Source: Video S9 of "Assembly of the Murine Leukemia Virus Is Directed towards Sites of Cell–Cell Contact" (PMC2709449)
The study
The authors use spinning disc confocal imaging in 3D over time to follow single MLV particles as they assemble, are released and pass between cells, in virus-producing cells cultured with target cells, and test the role of the viral envelope protein Env.

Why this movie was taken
It belongs to a comparison of Env mutants. The producer cell (HEK293, by the methods of the related figure) makes MLV with Env lacking histidine 8 (EnvΔH8), a deletion known to suppress fusogenicity without compromising receptor binding; the cytoplasmic tail is intact. Red is Gag-YFP, the viral structural protein; bright puncta are taken as virus particles. Green is CFP: dynamin2-CFP in the producer and the receptor mCAT1-CFP in XC target cells, both used to mark contacts. Left panel: red only; right panel: red and green. Frames are merged z-stacks; the clock starts at zero, frame interval not stated here. The final frame (clock 88:88:88, not a real time) appears to be all frames overlaid.

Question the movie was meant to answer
With this Env, where on the producer cell do new virus particles start to form, relative to regions touching and not touching a target cell?

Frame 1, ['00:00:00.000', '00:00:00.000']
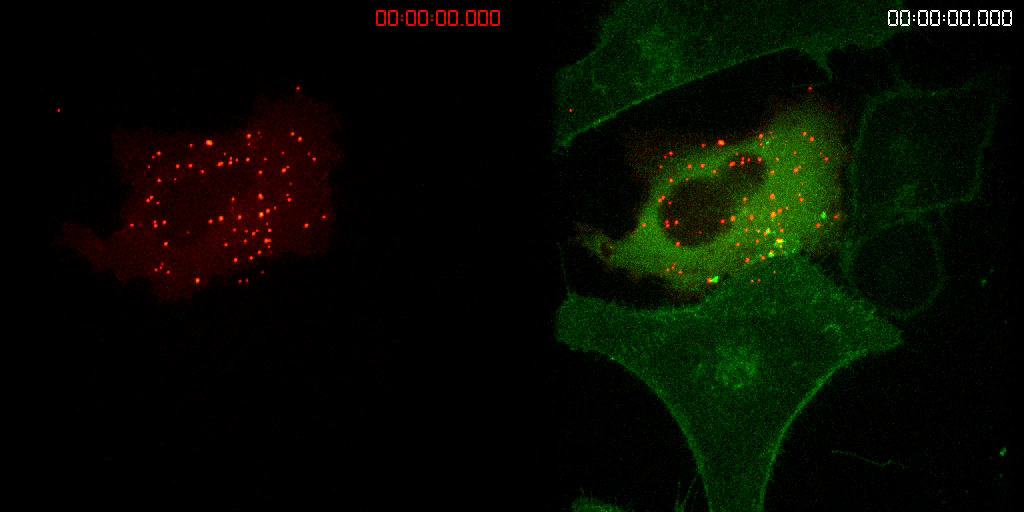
A single HEK293 cell is making MLV among several XC target cells. Gag-YFP, made in the cytosol, gives the diffuse haze that fills the producer; Gag normally binds the inner face of the plasma membrane, multimerises into a diffraction-limited bud and pinches off, while Env is incorporated at the surface. Env on the producer can bind mCAT1 on a target cell, holding the two membranes together. EnvΔH8 should still bind the receptor but fuse poorly, and its cytoplasmic tail, facing Gag inside the producer, is intact. The movie therefore tests whether adhesion with an intact tail, without efficient fusion, is enough to bias where new Gag puncta start.

The producer is already well into production, with dozens of puncta across it. Those projected over its nuclei-like dark areas probably sit on the upper or lower membrane, since the z-stack is merged. One broad target cell abuts or overlaps the producer's edge, and puncta look denser just inside that border, where bright CFP patches, either clustered mCAT1 or dynamin2, lie beside or on some of them. A few puncta lie over the target, perhaps transferred virus. This standing population cannot show where particles began: they could have assembled here or moved here afterwards, so only newly appearing puncta will answer the question.

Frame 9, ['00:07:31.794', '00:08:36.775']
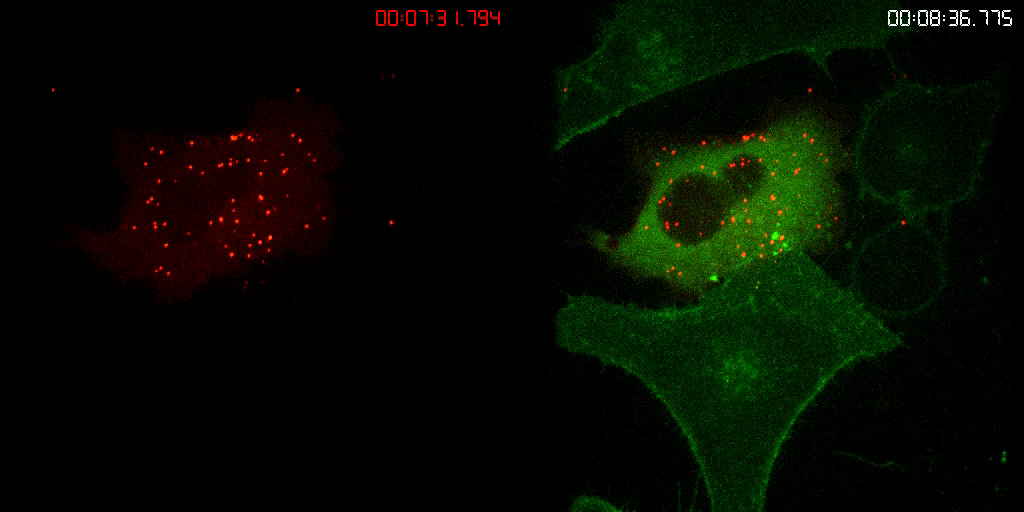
The contact is already moving finished virus toward the target, while most other particles stay in place. Two bright Gag-YFP puncta behind the CFP patches draw together around 5-6 minutes and slide as one spot toward the border by 8 minutes, so particles can enter this dense zone from elsewhere in the contact. Three dim puncta already over the target creep deeper in the same direction and fade. I see no convincing new start at the contact: nothing there brightens in place.

The Gag punctum beside the isolated CFP patch at the target border vanishes between one time point and the next, at about 6 minutes, while the patch persists. A loss that sudden fits detachment or rapid uptake rather than gradual disassembly. On the free edge opposite, a bright punctum slides along the margin until it joins others, so that denser group arises at least partly by movement and cannot simply be counted as assembly.

A bright punctum also appears abruptly between the two neighbouring target cells, outside the producer. A bud would normally brighten gradually, so this is probably a released particle that drifted in and stuck.

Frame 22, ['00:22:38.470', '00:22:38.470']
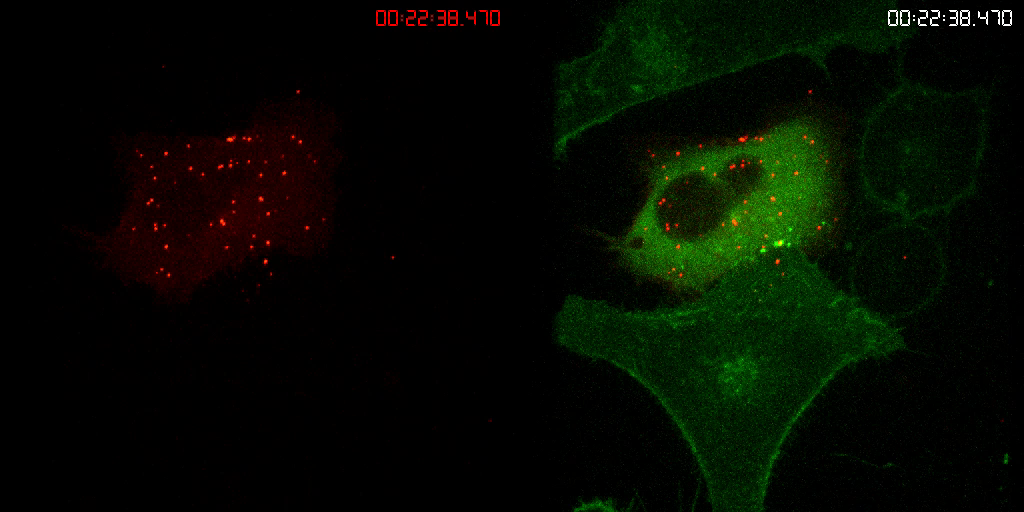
The contact hands on particles it already held. A medium-bright Gag-YFP punctum at the border crosses onto the target's tip at about 12-14 minutes, and a brighter one, which had slid to the border earlier, follows at about 18-20 minutes by almost the same route. Both can be followed continuously from the producer's border, so the contact is their source, as expected if Env-mCAT1 binding pulls released particles along; the merged stack cannot show whether they lie on or inside the target. Several other border puncta thin out while those over the nuclei and along the free edge largely stay, so bleaching alone is unlikely. I see no convincing new assembly site yet.

The contact membrane is also remodelling: the isolated CFP patch that outlasted its Gag punctum fades and is gone by about 18 minutes, and the cluster at the tip rearranges.

The particle caught between the two neighbouring targets disappears by about 17 minutes, and a dimmer punctum appears on the lower one a minute later. It may be the same particle after surface drift, or a different one. Brief multi-spot traces outside the producer are probably free particles diffusing during a z-stack.

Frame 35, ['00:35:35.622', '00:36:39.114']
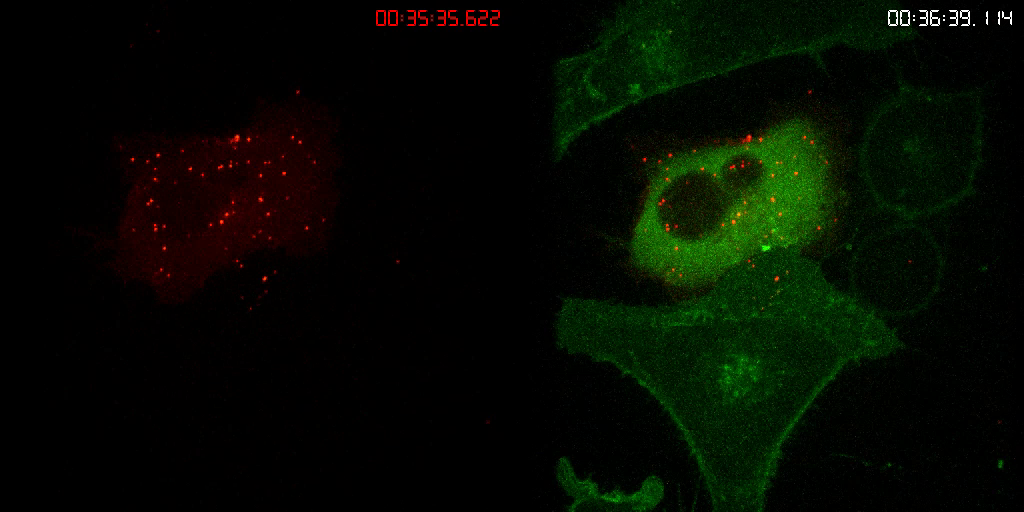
The contact now builds new virus as well as exporting old. Three Gag-YFP puncta grow from background in place: one just inside the border from about 23 to 29 minutes, one at the border itself from 28 to 35, and one beside the CFP patches that starts near 28 and is still brightening. Gradual growth without an incoming particle is what Gag multimerising into a bud should look like, and several minutes fits the 8-9 measured for HIV-1 (PMC2766258). The second grows beside an older punctum that is itself leaving, so the two are not the same particle. Meanwhile a bright punctum at the border vanishes in one step at about 28 minutes, by release or uptake.

Assembly is not exclusive to the contact: on the free edge, a punctum at the producer's far corner also grows gradually from about 24 minutes and becomes brighter than those three.

Over the target, the bright particle moves deeper with dimmer ones ahead of it. Elsewhere MLV surfs along filopodia with actin and myosin activity (PMC4785137); slow, persistent travel fits that, though transport inside the target is not excluded. The CFP patches briefly chain into the producer's area near 32 minutes, then mostly reduce to one, while the producer's narrow end retracts.

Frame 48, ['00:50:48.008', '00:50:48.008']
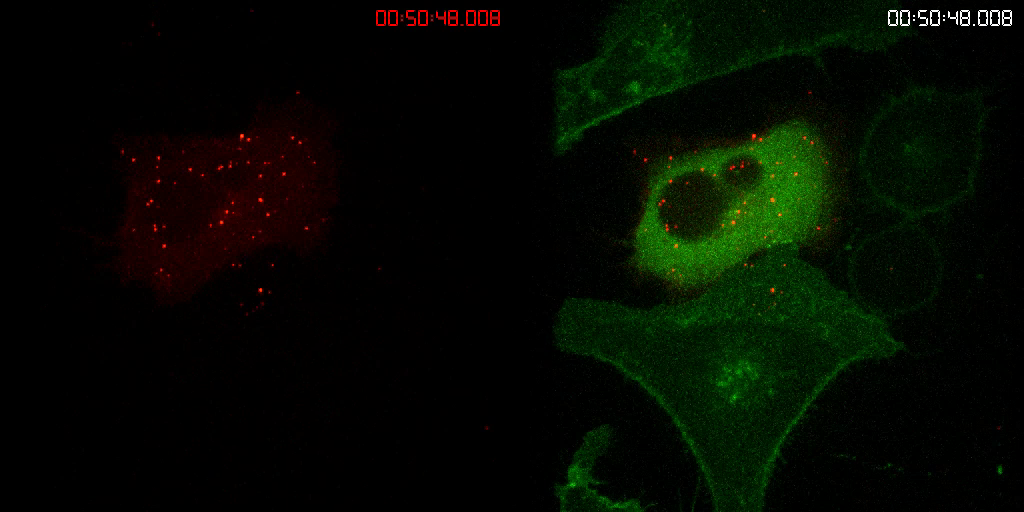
A particle made at this contact is now passed to the target. The Gag-YFP punctum that had been brightening beside the CFP patch levels off around 40 minutes, then shifts across the border from about 45 and lies well over the target's tip by 50. It is followed continuously, so in this one case assembly at the contact leads to apparent transfer some 15-20 minutes after the punctum first appeared. It takes nearly the same route as the earlier bright particle, which supports a shared exit path. That bright particle creeps farther from the producer, with fainter puncta still ahead of it. No further start is evident at the border in this interval.

The CFP patch shrinks after about 43 minutes and is lost by 50, and a gap opens between the cells to one side of the tip, although the tip still touches. The clustered receptor or dynamin2 has probably dispersed or been internalised, so the patch is not needed to keep the cells together.

On the small rounded target, a particle drifts toward the cell centre and dims, independently of the producer contact; surface retrograde flow or transport after uptake would both fit. Most puncta on the producer stay put.

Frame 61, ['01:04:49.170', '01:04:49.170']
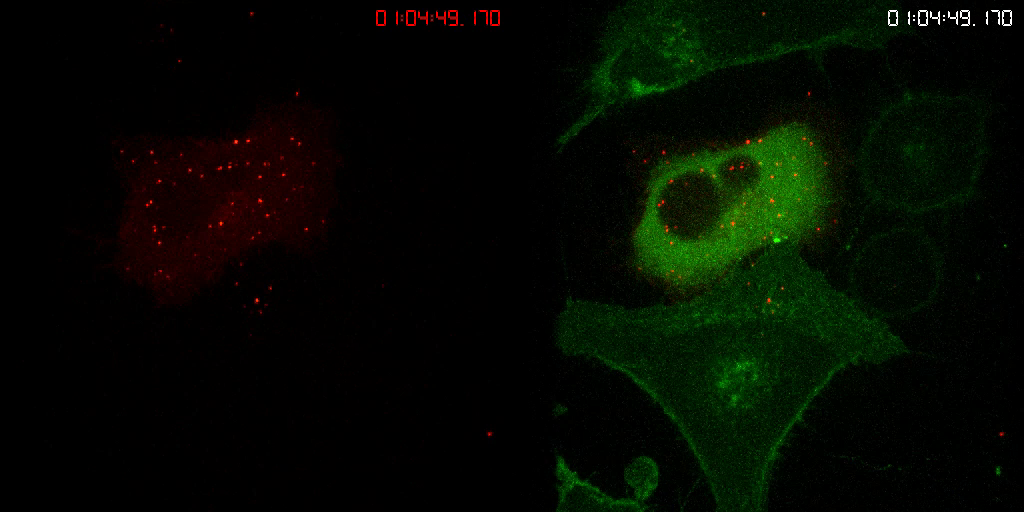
The contact rebuilds its membrane cluster without an obvious burst of virus assembly. A CFP patch reappears at the target's tip around 53 minutes, grows into several bright lobes by 57-58, and persists in compact form, so the earlier loss was one phase of an episodic process. Renewed mCAT1 clustering by Env or local dynamin2 recruitment could each explain it, since both carry CFP. No bright Gag-YFP punctum builds up with it, so the patch does not by itself mark an assembly site.

Over the target, dimmer puncta move deeper, including two that had formed at the contact, and close on the bright particle, which creeps slowly the same way. This strengthens the idea of a shared inward flow, on the surface or after uptake.

On the producer, most puncta hold position. A faint one grows over about 53-58 minutes on the flank left by the retracted narrow end, away from the target's tip; it is a weak candidate for assembly off the contact. A bright punctum near the larger dark nucleus-like area disappears abruptly at about 65 minutes, and the free-edge pair separates, again rearranging older virus. The neighbouring target beyond that edge retracts its corner into a thin tail.

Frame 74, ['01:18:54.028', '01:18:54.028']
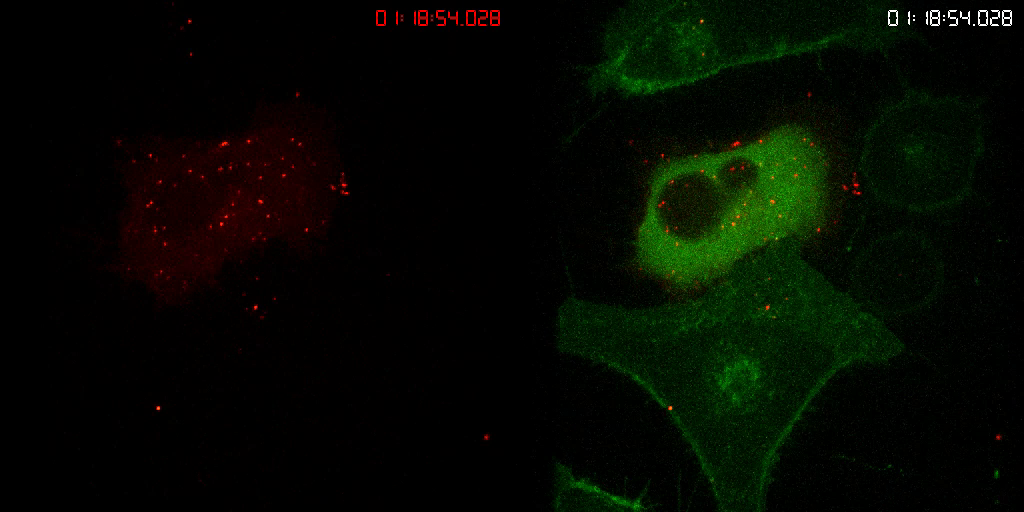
The contact starts a new particle where its membrane cluster comes apart. The bright CFP patch at the target's tip is still strong at 67 minutes, breaks into fine specks by 69 and is essentially gone by about 74, while the cells stay together. At the same spot a Gag-YFP punctum rises slowly from near background at about 66 minutes to more than twice that first level by 76-79. It brightens as CFP fades, so it is not spill-over from the cluster, and gradual growth in place makes it a good candidate for assembly at the contact. Receptor dispersal or dynamin2-linked uptake could explain the loss of the patch.

Assembly is not confined there. A punctum also grows gradually between the two nucleus-like areas, far from the border, at about 66-72 minutes and persists. Another returns by 68-71 minutes close to where a brighter one vanished at 65; it could be a fresh bud or the older particle back in view.

Over the target, the bright particle creeps only slightly deeper. Another particle lands abruptly on that target's far edge by 77 minutes and stays, probably virus captured from the medium. On the free edge, older puncta regroup, and the neighbouring target's tail retracts further.

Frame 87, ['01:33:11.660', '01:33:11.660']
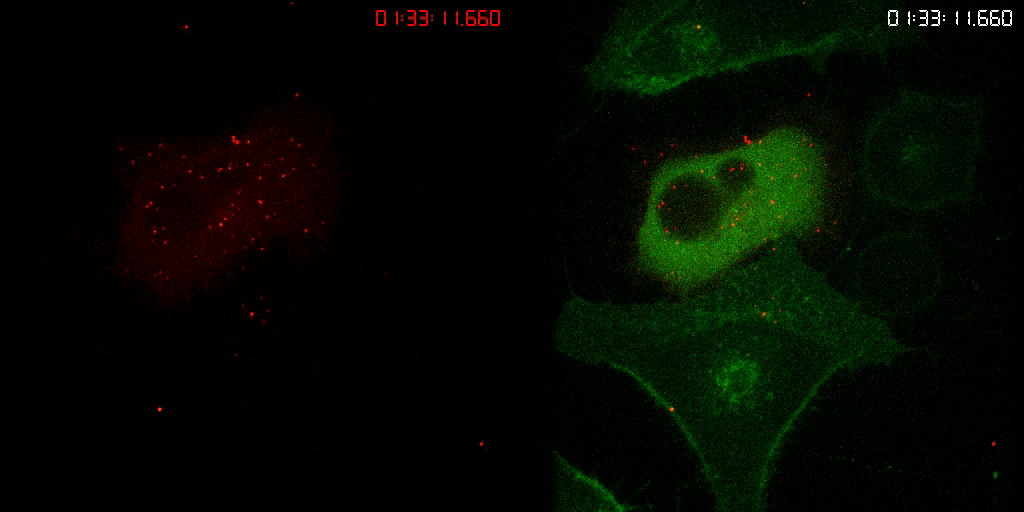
The contact goes on assembling virus although its CFP cluster does not rebuild. A second Gag-YFP punctum grows in place at the border, a short way along from the first, from about 80 to 90 minutes and then holds, so new virus there does not need a visible patch of clustered receptor or dynamin2. The first, which rose at the old cluster site, stays at full brightness until about 90 minutes and then begins to edge off the border toward the target. A fainter third one builds by about 83 minutes and shifts onto the target's margin, too dim to weigh heavily. Most puncta on the producer's body keep their places, including the recent one between the nucleus-like areas, so they behave like anchored buds or stuck particles.

Virus already over the target keeps moving inward. The bright particle creeps slightly deeper, and dimmer ones closer to the border end up gathered around it, consistent with a shared flow. The particle on the target's far edge stays put, supporting stable capture.

On the free edge, the older group shifts along the margin and rearranges into several lobes. A free particle passes the producer's opposite margin at about 79 minutes without leaving a new punctum behind.

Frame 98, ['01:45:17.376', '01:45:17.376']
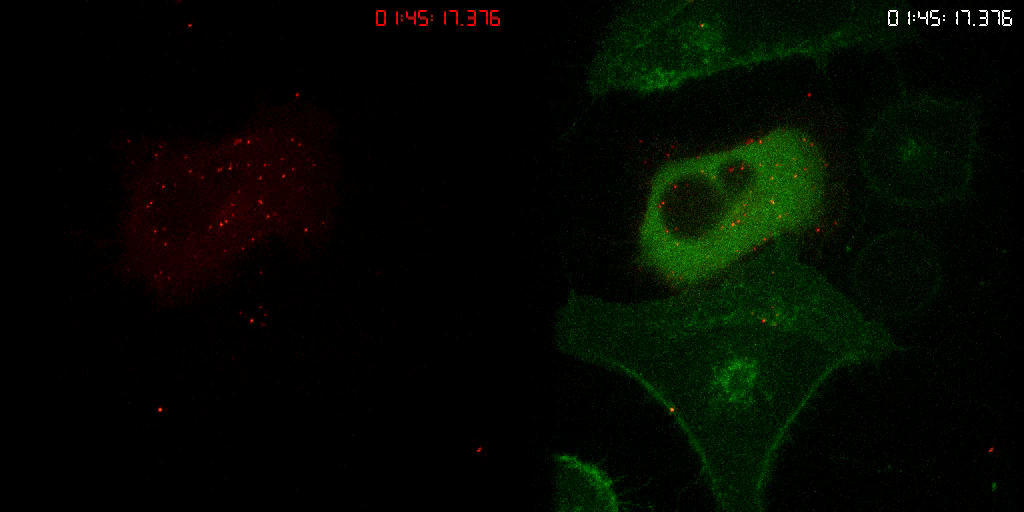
The contact hands over another particle that it made. The Gag-YFP punctum that grew at the border where the CFP cluster dispersed now moves step by step out over the target's tip and is well beyond the border by 105 minutes, the same particle throughout. It stayed at the border for roughly 25 minutes after it first appeared, then left by nearly the path of the earlier ones, so assembly at the contact followed by apparent transfer is seen a second time near the tip. The other recent start along the border stays where it formed, as expected for a bud not yet released or a particle still tethered.

The bright particle and its dim companions creep slightly deeper, among fine CFP specks. These could be receptor-rich surface folds or endosomes, so the specks do not establish uptake. The large CFP cluster at the border does not return.

Most puncta on the producer's body stay anchored. On the free edge, the bright group repeatedly spreads into a row and bunches again, ending dimmer, consistent with sliding along the margin and perhaps some release. A lower neighbouring cell, meanwhile, pushes in with a CFP-rich edge and fine protrusions, away from the producer.

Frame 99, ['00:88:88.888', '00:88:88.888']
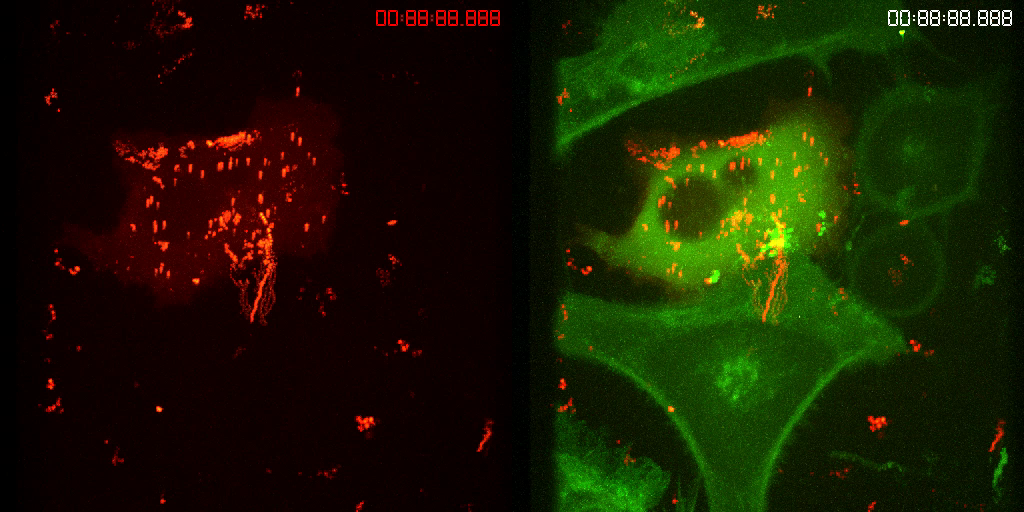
This frame overlays the whole recording, so it shows cumulative paths rather than a new state. Virus leaves mainly through one contact zone: Gag-YFP tracks begin at or near the border, where CFP clusters recurred, run out over the target, and draw together short of its perinuclear CFP structure. With the outward movement already seen, this strongly supports a shared exit route and inward flow, probably from Env-receptor capture coupled to actin or to transport after uptake. EnvΔH8 therefore still permits this apparent transfer.

Elsewhere on the producer, puncta leave short parallel strokes, a shared drift that confirms most are anchored. Broader smears along the free edge reflect lateral rearrangement.

The bundle mixes two kinds of particle that the overlay alone cannot separate: older ones present from the start, including the brightest, and a few that were seen to grow at the border before leaving. Only the latter report where assembly began. They show that the contact was supplied partly by new assembly, so the dense tracks fit contact-directed assembly without measuring it.

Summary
A HEK293 producer makes MLV while touching a large XC target. Gag-YFP normally gathers at the plasma membrane and buds; Env can bind mCAT1, linking virus or producer to the target. The producer already carried dozens of puncta at 0 min, and most on its body stayed anchored through 105 min. The contact was the active zone. Older border puncta crossed onto the target at 12-14 and 18-20 min, the second being the bright particle that then crept deeper. New puncta grew gradually at the contact at about 23-29, 28-35, 28-40, 66-79 and 80-90 min. Three of these later moved over the target: one after 50 min, one from about 45 min and one after about 90 min. CFP clusters at the contact were lost by 50 min, regrew at 53-58 min and dispersed by about 74 min while the cells stayed together. On the free edge, puncta slid, bunched and spread as the producer's narrow end retracted. The system thus both assembled virus at the contact and handed it over, probably by receptor capture and inward flow.

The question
Mostly at the contact, though not only there. Five puncta rose from background in place at or just inside the target border, a strip covering only about 15% of the producer's projected area. Two clear ones rose elsewhere: at the free-edge corner from about 24 min and between the nucleus-like areas at 66-72 min. A few faint candidates lie in both regions. In the same study's control movie with contact-directed assembly, the starts its authors marked show the same gradual rise; in the movie with Env lacking its cytoplasmic tail, gradual starts occur mostly on the producer's body away from the target. So this movie favours the view that receptor binding with an intact tail biases assembly to the contact without efficient fusion. It is one cell with few events; abrupt arrivals were not counted, and the merged stack hides which membrane holds a punctum.

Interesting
First, the contact's CFP clusters come and go without the cells parting, and one new Gag punctum rose at the cluster site as CFP faded, while another grew later with no cluster. Clustering may prepare the membrane, or the timing may be chance. I am confident of the cycle in this one contact, not of its cause. Labelling mCAT1 and dynamin2 in different colours, then inhibiting dynamin, would separate them.

Second, particles from one contact zone converge on the target and stop short of its perinuclear CFP structure. This suggests a common flow, on the surface or inside. MLV surfing on filopodia is blocked by myosin II and actin inhibitors (PMC4785137). I am fairly sure of the convergence, unsure of the compartment. The same inhibitors, with a pH-sensitive particle label, would test it.

Third, two contact-born particles near the tip stayed at the border for about 15-25 min after they appeared before moving onto the target. In HIV-1, Gag assembly takes 8-9 min and release comes about 25 min after onset (PMC2766258), so the wait may be budding and fission, or receptor capture. This rests on two events. Tracking many starts with and without mCAT1 on the target would separate them.

